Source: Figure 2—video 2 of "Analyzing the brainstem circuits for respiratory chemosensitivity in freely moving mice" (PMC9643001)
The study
The authors image calcium activity through an implanted GRIN lens and a head-mounted mini-microscope in brainstem nuclei of awake adult mice, while recording breathing by whole-body plethysmography and raising inspired CO2.

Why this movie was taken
It shows example neurons of the retrotrapezoid nucleus (RTN) in a wild-type C57BL/6 mouse injected with AAV9-syn-GCaMP6s (neuronal calcium sensor, brighter when calcium rises). It is a screen view of the analysis software. Top right: motion-corrected greyscale fluorescence, 691 x 524 µm, with hand-drawn magenta outlines (ROIs). Top left: fluorescence traces of four ROIs (C17, C11, C27, C08). Bottom left: CO2 level (%) and breathing trace. Bottom right: a second greyscale video, probably the synchronised view of the mouse in the chamber (not labelled). CO2 goes from 0 to 3%, then 6%, then back to 0, about 3 min per step; the time axis has no unit but is probably seconds. Whole traces are already drawn in the first frame. No clock is printed; playback speed is not stated.

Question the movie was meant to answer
Does calcium activity in these RTN neurons change when inspired CO2 changes, and if so, when and how?

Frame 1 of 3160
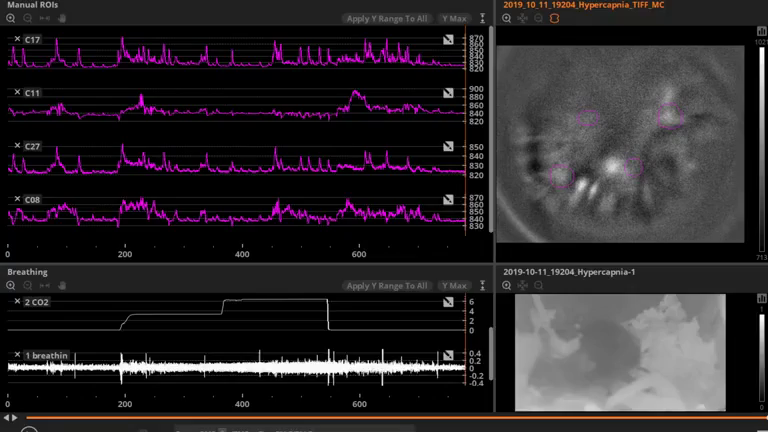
The retrotrapezoid nucleus lies near the ventral surface of the medulla. From other work, its chemosensitive neurons, glutamatergic and Phox2b-positive, detect CO2-derived acid through the proton receptor GPR4 and the TASK-2 potassium channel, receive further chemosensory input, and excite the respiratory network so that breathing clears CO2 (PMC11376338). Here the synapsin promoter drives GCaMP6s in neurons generally, so an outlined cell need not be a chemoreceptor. Raising inspired CO2 to 3% and then 6% tests whether their calcium follows the stimulus.

The cursor sits at the end of the record and all four traces end near baseline, so the mouse is probably back in room air. A few unoutlined cells or processes are bright, but nothing printed shows that this fluorescence image belongs to that moment.

The drawn traces already argue against one simple CO2 response. C17 and C27 fire brief transients before CO2, cluster them as it first rises, fire repeatedly late in the 6% step and continue after withdrawal; their near-identical timing suggests common input or shared out-of-focus signal. C11 and C08 show slower elevations, early in 3% CO2 and again after CO2 has returned to zero (C08 near 580, C11 near 592); C08 also rises during 6%. The breathing signal, by contrast, is largest late in 6% CO2. Large breathing deflections at the first CO2 rise and at its withdrawal leave arousal or movement as alternative drivers.

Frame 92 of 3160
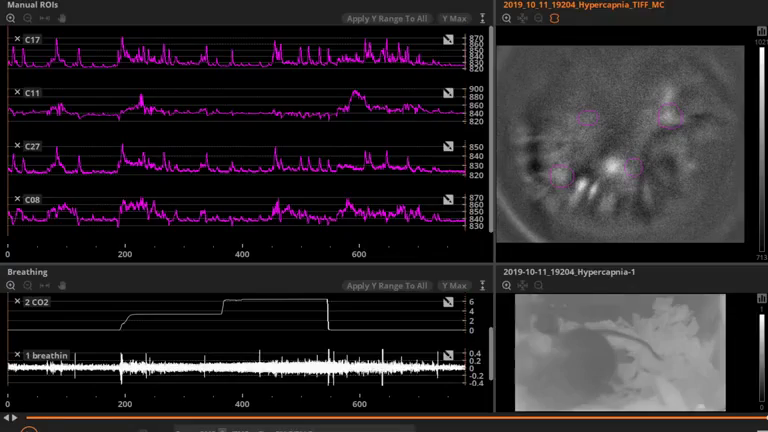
The mouse is now at the start of its room-air baseline, before any CO2 reaches the RTN, but its neurons cannot yet be read from the image. The cursor has jumped from the end of the record back to zero and the mouse lies differently, its rounded body displaced and its tail now visible. The fluorescence panel, however, still holds the same picture as the opening frame, down to the noise, so the matching cells are one image shown twice and say nothing about calcium before and after the CO2 challenge.

The traces do allow that comparison. C17 and C27 are low at both ends of the record, while C11 and C08 begin roughly 10 units above their final levels. None of the four, then, finishes with calcium above its starting level, which argues against a lasting rise after CO2; the higher start of C11 and C08 could be leftover activity from before the record.

C17 and C27 have their first transients marked at about 10 and 25, long before CO2, so spontaneous activity or behaviour must drive those.

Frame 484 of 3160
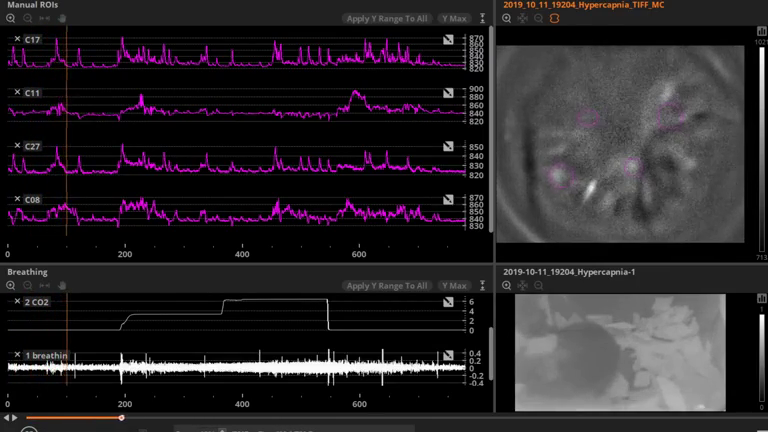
Still in room air, this part of the brainstem becomes active as the mouse moves, so these neurons can raise their calcium without any CO2 stimulus. Each outline's brightness follows one trace: the central outline is C08, the one nearest the elongated profile is C11, the one beside the branching dark structures is C17, and the remaining one is C27. The animal keeps a curled posture until about 66, has stretched and turned by about 80, and is curled again by 95. Around that shift C17 and C27 reach their tallest pre-CO2 transient, near 82, C11 and C08 show slower elevations, and the breathing trace carries brief large deflections. Arousal or motor-related input probably contributes, although tissue displacement could add signal that motion correction cannot remove.

The shared transients near 10 and 25 come with the mouse almost still, so gross movement is not the only trigger. At all three, an unoutlined cell beside C08 and a second streak beside the elongated profile flare far more strongly than the outlined cells do. C17's glow is a compact spot about 200 µm from that cell, so it is probably a separate co-active neuron; C27's is faint and diffuse and could be partly scattered light. The elongated profile itself never flares, which fits strong expression or high resting calcium. C08 is still raised at 100, so its calcium outlasts the faster transients.

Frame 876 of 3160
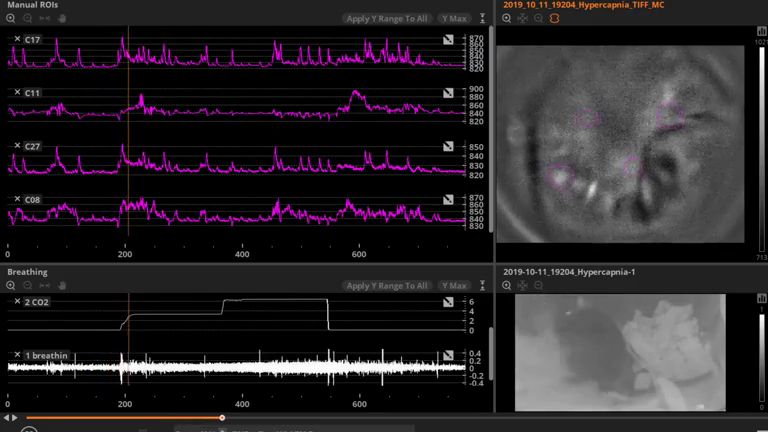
The neurons become active together just as CO2 enters the chamber, but the first burst slightly precedes both the gas and the movement, so it cannot be assigned to CO2. From about 100 to 185 the mouse stays curled and the neurons are mostly quiet: C08 falls back to baseline by about 120, and C17 and C27 fire one shared transient near 120, a few time units after a sharp breathing deflection and without a change of posture.

Near 187 the cell beside C08, the second streak and C17 light up while the mouse is still and the CO2 trace is flat. CO2 starts to rise near 190 and the mouse starts to move at the same time. A larger burst follows near 194, right after a very large breathing deflection, and C08 climbs. The burst at 187 could be spontaneous, like those at 10, 25 and 120, a reaction to the gas switch, or CO2 reaching the mouse before the sensor registered it.

By 206, near 3% CO2, the mouse has changed posture and the flare has faded, yet C08 stays raised and C11 is rising slowly. C08 also dips exactly when its bright neighbour flares. A dark ring surrounds that neighbour at each burst and reaches C08's outline, so these dips are probably an image-processing effect and not silencing.

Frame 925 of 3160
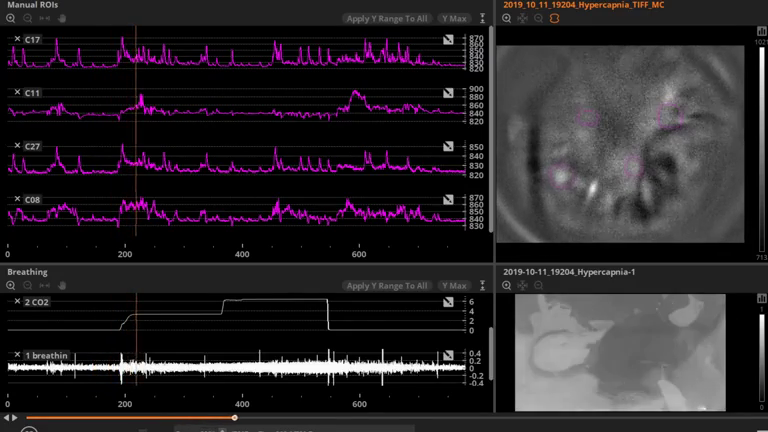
The mouse is now fully awake and walking in about 3% CO2, so these neurons are active through a mixture of chemical stimulus and behaviour. Between about 206 and 218 the animal leaves the pale, nest-like material, turns, and crosses the chamber with its tail trailing. A pale object that travels with it is probably the head-mounted microscope. CO2 has almost levelled off.

The neurons differ in how they continue. C17 and C27 have dropped from their peak near 195 but stay above their earlier room-air floor, C08 holds its plateau, and C11 edges upward toward its later peak. Sustained calcium in C08 could reflect ongoing CO2 drive, but locomotion or arousal would produce the same pattern here. The unoutlined elongated profile stays bright throughout, as before.

Dark structures, probably blood vessels, keep changing shape beside the outlined cells as the mouse moves, so small, slow changes such as C11's deserve caution.

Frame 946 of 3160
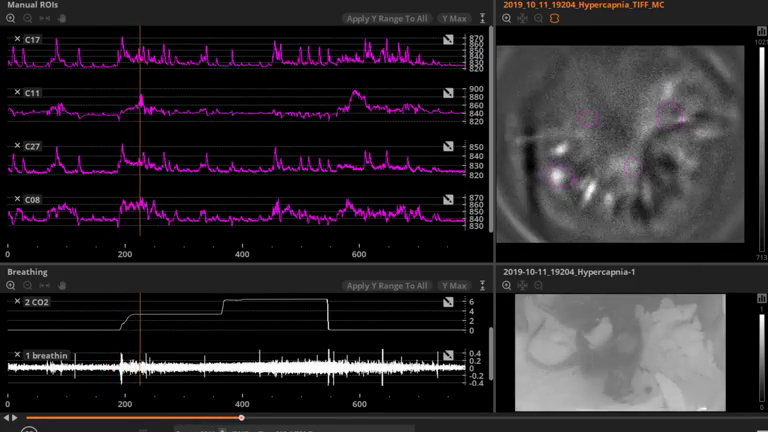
C11 and its immediate neighbour now fire together while CO2 holds steady near 3%, so a new CO2 step did not trigger this burst. From about 218 to 222 the cells change little while the mouse turns and the probable head-mounted microscope swings with it. Near 225 the outlined neuron nearest the elongated profile, which is C11, brightens with an unoutlined neighbour, just as the C11 trace climbs steeply. A rise of about one time unit, if seconds, fits a spike burst reported by GCaMP6s.

C17, C27 and the cell beside C08 change much less, so recruitment is selective and involves a different pair of cells from the earlier shared bursts. CO2 may be raising C11's excitability, since its calcium had been creeping up since the gas arrived, with input tied to arousal or movement supplying the final burst.

The background and dark structures darken and the image sharpens at the same moment, so a focus shift probably exaggerates the flare. The small brightening of the elongated profile and of a round profile beside it can be explained that way and is weak evidence that they fire.

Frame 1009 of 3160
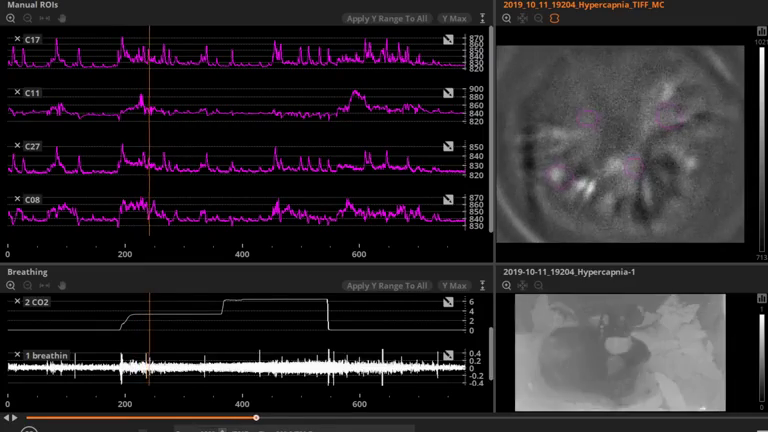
Activity now passes from C11 and its neighbour to the other group while CO2 holds near 3%, so these neurons are following something faster than the gas level. C11 and its neighbour stay bright until about 229. They then dim as the cell beside C08 and the second streak beside the elongated profile light up near 231, with a shared C17 and C27 transient. The cell beside C08 has largely faded by 235 and the group flares again near 240, a few time units after a sharp breathing deflection. The mouse gathers into a rounded posture near 231, then turns and repositions until 241, so shifting synaptic input with behaviour or with a large breath is a plausible driver.

The second streak is a neuron in its own right: it has brightened with the cell beside C08 in each shared burst so far, and it fades more slowly.

C08 drops almost to its floor near 240 and recovers at unchanged CO2. The drop coincides with the flare of its bright neighbour, whose dark surround reaches C08's outline, so it is probably an image-processing effect and says little about whether CO2 sustains C08.

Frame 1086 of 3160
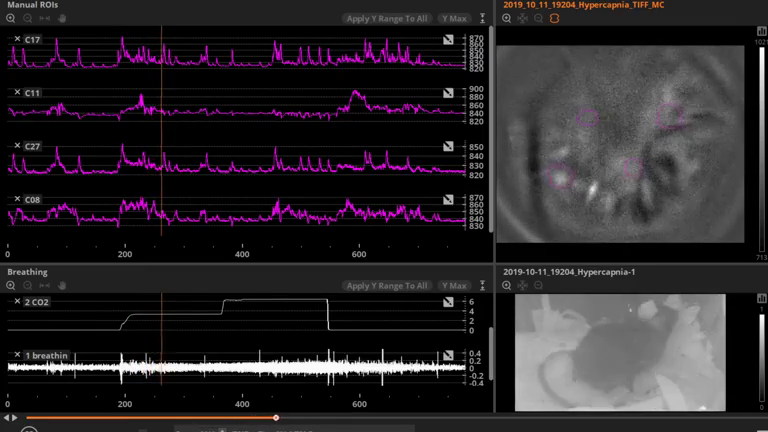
The recorded neurons settle into a quieter state while CO2 stays near 3%, so the early activity at this step was not simply maintained by the gas. Between about 241 and 262 C11 subsides toward baseline, C17 and C27 drift down without a shared burst, and C08 rises to a last maximum near 250, then falls toward its floor. A strong start followed by decline at constant CO2 is what an adapting chemosensory response would look like; from other work, many RTN neurons respond in this way (PMC10773801). Waning arousal input would look the same.

The mouse is not at rest. It turns repeatedly and swings toward the nest-like material by 262. No broad flare accompanies these turns, so gross movement alone is not enough to recruit the group.

C11 stays visible inside its outline through these posture changes, as a dim cell body with some resting fluorescence. The second streak beside the elongated profile fades by about 248, several time units after the cell beside C08 went dark. This is the slow decay of a separate neuron after the burst near 240, probably from longer firing or slower calcium clearance.

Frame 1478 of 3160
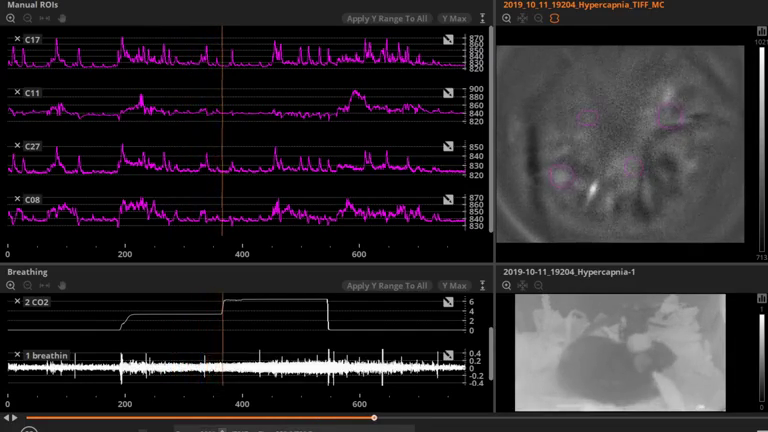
The neurons grow quiet through the end of the 3% step, with a few brief events between 262 and 367, although CO2 never leaves 3% until the step to about 6% begins. The shared group fires near 265, as the mouse is still turning, and again near 275, when it has come to rest: each time the cell beside C08, the second streak, C17 and C27 rise together, and the streak's slow decay is still visible at 280. Near 285 a different unoutlined cell, just outside C17's outline, brightens alone and fades over about 10 time units, while the mouse makes only small movements.

The mouse keeps one rounded posture from about 272 to 320 and the traces stay low after 290. As it shifts and turns, the group fires again near 338, C08 rises modestly just beforehand, and the breathing trace shows a sharp deflection near 335. That timing favours behavioural or respiratory input, perhaps acting on CO2-raised excitability.

By 367 the mouse has been out of its curl for some time, and no flare accompanies the new CO2 rise. This strengthens the case that rousing or another transient input contributed to the burst at 3% onset, although acidification could still recruit cells slowly.

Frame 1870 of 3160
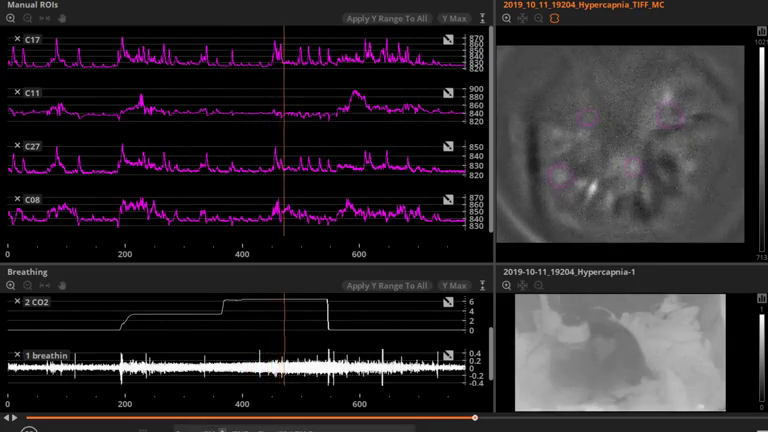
The 6% step does not recruit this group promptly: breathing gradually enlarges while the neurons stay mostly quiet, and a broad flare comes about 90 time units later at steady CO2. Other chemosensory cells, in or outside this view, could support that breathing. One shared burst does occur near 382, when the cell beside C08, the second streak and C17 flare, with C27 weaker, and the mouse hardly moves.

From about 390 to 450 the mouse stays in one posture and the field is quiet, even through a sharp breathing deflection near 429. The mouse then starts an abrupt turn near 451, and two to three time units later the group flares, with a second flare near 464. C17, C27 and C08 climb, but C11 does not. By 472 the flare is gone although CO2 is unchanged. The order, movement first and calcium after, favours arousal input as the trigger, with delayed acidification perhaps contributing. The flares stand out as compact cells, so shifted tissue alone is a poor explanation, though movement may exaggerate them.

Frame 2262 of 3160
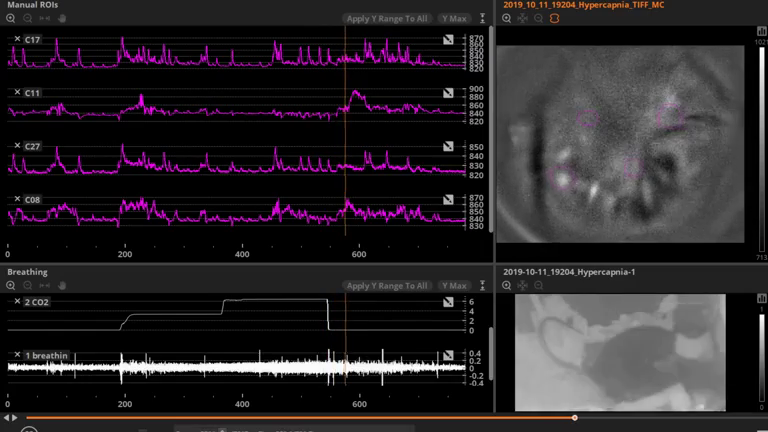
C08 and C11 become more active after CO2 is withdrawn, the opposite of what a graded acid-driven response predicts. From 472 to 546, at about 6%, breathing stays enlarged and the shared group fires every 13 to 20 time units (near 499, 512, 531 and 545), more regularly than late in the 3% step: the cell beside C08 and the second streak flare each time with C17 and C27. C11 stays at or slightly below its baseline, so any CO2-raised excitability is selective.

CO2 falls to zero near 547, amid large breathing deflections. The mouse is fairly still from about 550 to 560 and the field stays quiet. It starts to move near 561, and C11, C08 and C27 step up within the next few time units. By 577 it has stretched out and turned; C11 and its unoutlined neighbour glow and C08 is near a peak.

Renewed arousal or movement fits this timing. So does rebound: from other work, RTN neurons with adapting responses, and some inhibited by CO2, often show a burst after hypercapnia ends (PMC10773801). The neighbouring dark structures also sharpen, so a focus shift may enlarge the glow, but the sustained elevations in C08 and C11 argue against a momentary artefact alone.

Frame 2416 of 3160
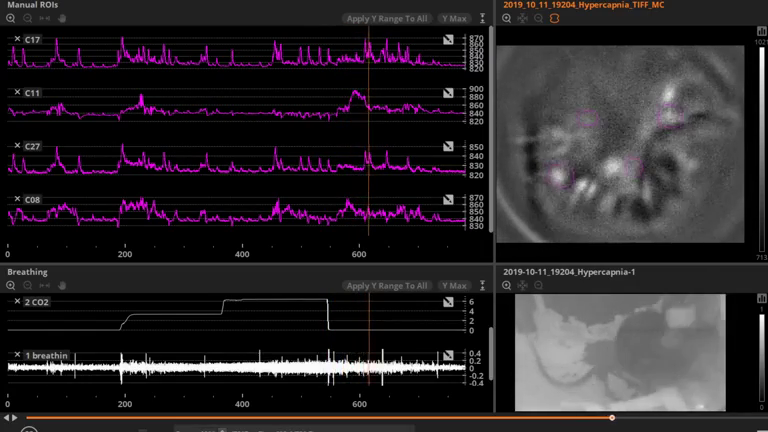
Two groups of these neurons take turns in room air, C11 and its neighbour swelling slowly and the shared group then firing briefly, so their recruitment here is not set by inspired CO2. From about 580 to 592 C11, the outlined neuron nearest the elongated profile, and its unoutlined neighbour brighten to their highest level of the record, while most of the field stays unchanged. They do so as the mouse is nearly still, from about 584 to 591, and as breathing shrinks from its 6% level. This argues for sustained firing and against a passing movement artefact; a rebound after CO2 withdrawal and lingering arousal both remain possible.

As the mouse turns again the cell beside C08 and the second streak flare twice, near 609 and 616, each with a shared C17 and C27 transient, while C11 falls steeply. This is the same group that fired near 454 and through late 6%, so it is a recurring, commonly driven set. Its members lie up to about 200 µm apart, so shared input is more likely than scattered light for C17, less certainly for the fainter C27.

Near 616 the cell just outside C17's outline, seen alone near 285, also glows.

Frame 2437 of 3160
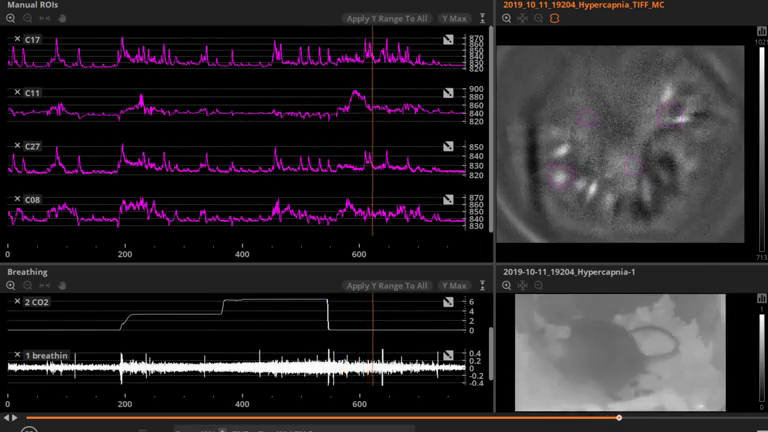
The shared burst now ends cell by cell in room air, and a different subset is bright as the mouse turns, so activity still passes between small groups within seconds (if the axis is in seconds).

The cell beside C08 fades first, within a few time units, while the second streak dims more gradually until about 622. The elongated profile stays bright throughout. These different decays recur after each shared burst and probably reflect longer firing or slower calcium clearance in the streak's neuron.

The mouse stays rounded until about 620, then reverses direction by 622. Now C11's unoutlined neighbour is distinct again, as it was with C11 near 225 and 590, and a narrow streak lights up at the edge of C17's outline, beside the glowing cell just outside it. Movement-related input could recruit them, and the streak could be a process of that cell, but its abrupt appearance with the turn makes a focus shift equally plausible. C11 itself remains moderately bright on its way down from its peak.

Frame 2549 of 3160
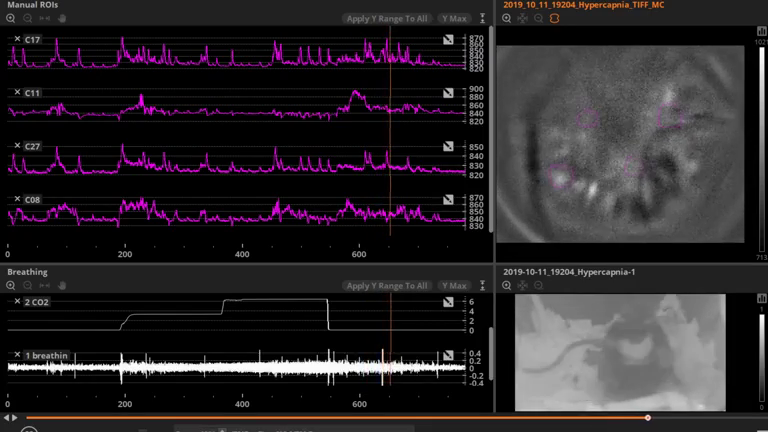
The recurring, commonly driven group fires again about 100 time units after CO2 withdrawal, and this burst helps to separate neuronal activity from gross movement. The mouse turns repeatedly from 622 to 652, yet C11's neighbour and the streak at the edge of C17's outline dim by about 632. Near 638 comes one of the largest breathing deflections of the record. The cell just outside C17's outline glows then and C17's trace rises, but C27, the cell beside C08 and the second streak do not, so C17's outline also collects a signal that the shared group lacks.

The shared group flares only near 645, with the cell beside C08, the second streak and the joint C17 and C27 transient; by 652 it has largely dimmed while the elongated profile remains. Since vigorous turning before and after leaves it dark, displacement alone is a poor explanation.

C11 has no matching large peak, so the input is selective. It probably reflects behavioural state or respiratory-network drive, perhaps following the large breath, since inspired CO2 stays at zero, though blood CO2 was not measured here.

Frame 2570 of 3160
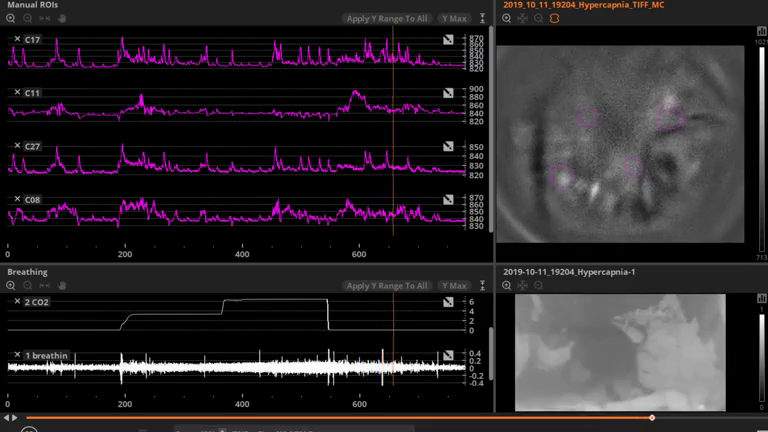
The commonly driven group stays quiet after its burst near 645, even though the mouse is moving vigorously in room air, so locomotion alone again fails to recruit it. Between about 652 and 657 the animal gathers into a rounded posture, then unfolds and reaches across the chamber with the probable head-mounted microscope leading. Neither the second streak nor the cell beside C08 flares again. C17 and C27 show no large new transient, and breathing has no deflection like the one near 638. The input that synchronises this group is probably brief and tied to a particular behavioural or respiratory event.

The last posture does move the tissue: the dark structures change shape, and C11 looks dimmer and slightly off-centre in its outline. The elongated profile narrows and the glow just outside C17 weakens too. These joint changes fit displacement or defocus better than several cells falling silent, and a fixed outline could record them as a false drop in calcium.

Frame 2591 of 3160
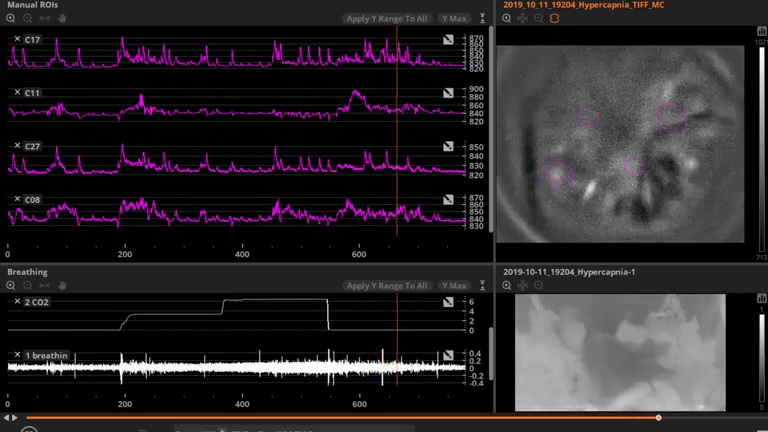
One unoutlined cell brightens alone near 663 in room air, on the far side of the dark structures from C08. It is only a faint patch while the mouse gathers into a rounded posture and turns, then becomes distinct within about one time unit as the animal changes position again. The second streak and the cell beside C08 stay dim, so this is not the familiar joint burst.

A brief burst of firing could explain that cell, but tissue displacement or a focus shift is more likely. The same patch also brightened briefly near 86 and 225, each time as the mouse moved, and here the dark structures sharpen, C11 sits off-centre in its outline and the glow just outside C17 weakens. C11 had re-centred in between, so its dimming near 657 was probably a reversible shift and not falling calcium.

C17 is close to a transient that C27 shows only weakly, if at all. As near 638, the two are less interchangeable than their earlier synchrony suggested.

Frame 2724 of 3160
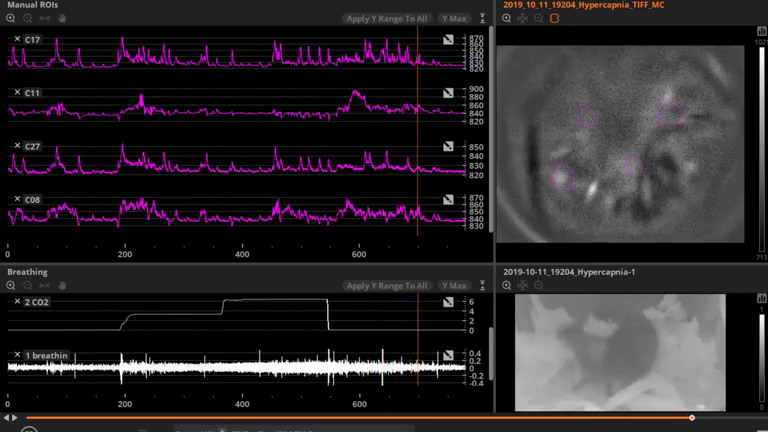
The commonly driven group fires a strong joint burst near 681 in room air while the mouse's body stays still, so, as near 10, 25 and 120, neither raised inspired CO2 nor a change of posture is needed. The mouse moves until about 670. Near 666 to 669 C17 rises without C27 and the cell just outside its outline glows, while the shared group stays dark; that event belongs to C17 and its neighbour alone. The animal then holds one rounded posture, with only small shifts, from about 675 to 693.

In mid-pause the cell beside C08 and the second streak flare with a shared C17 and C27 transient. C11 and its unoutlined neighbour are also moderately raised, and thin streaks near them light up, possibly active dendrites. By 686 the cell beside C08 is dark, fast enough for a brief spike burst read through GCaMP6s, while the second streak again fades more slowly. The later movement, near 697, brings no flare.

Shared synaptic input, perhaps linked to sniffing, a sigh or small head movements, is the likeliest driver, though breathing shows no deflection like that near 638. The lone patch at 663 had faded within a couple of time units, as expected of a passing displacement.

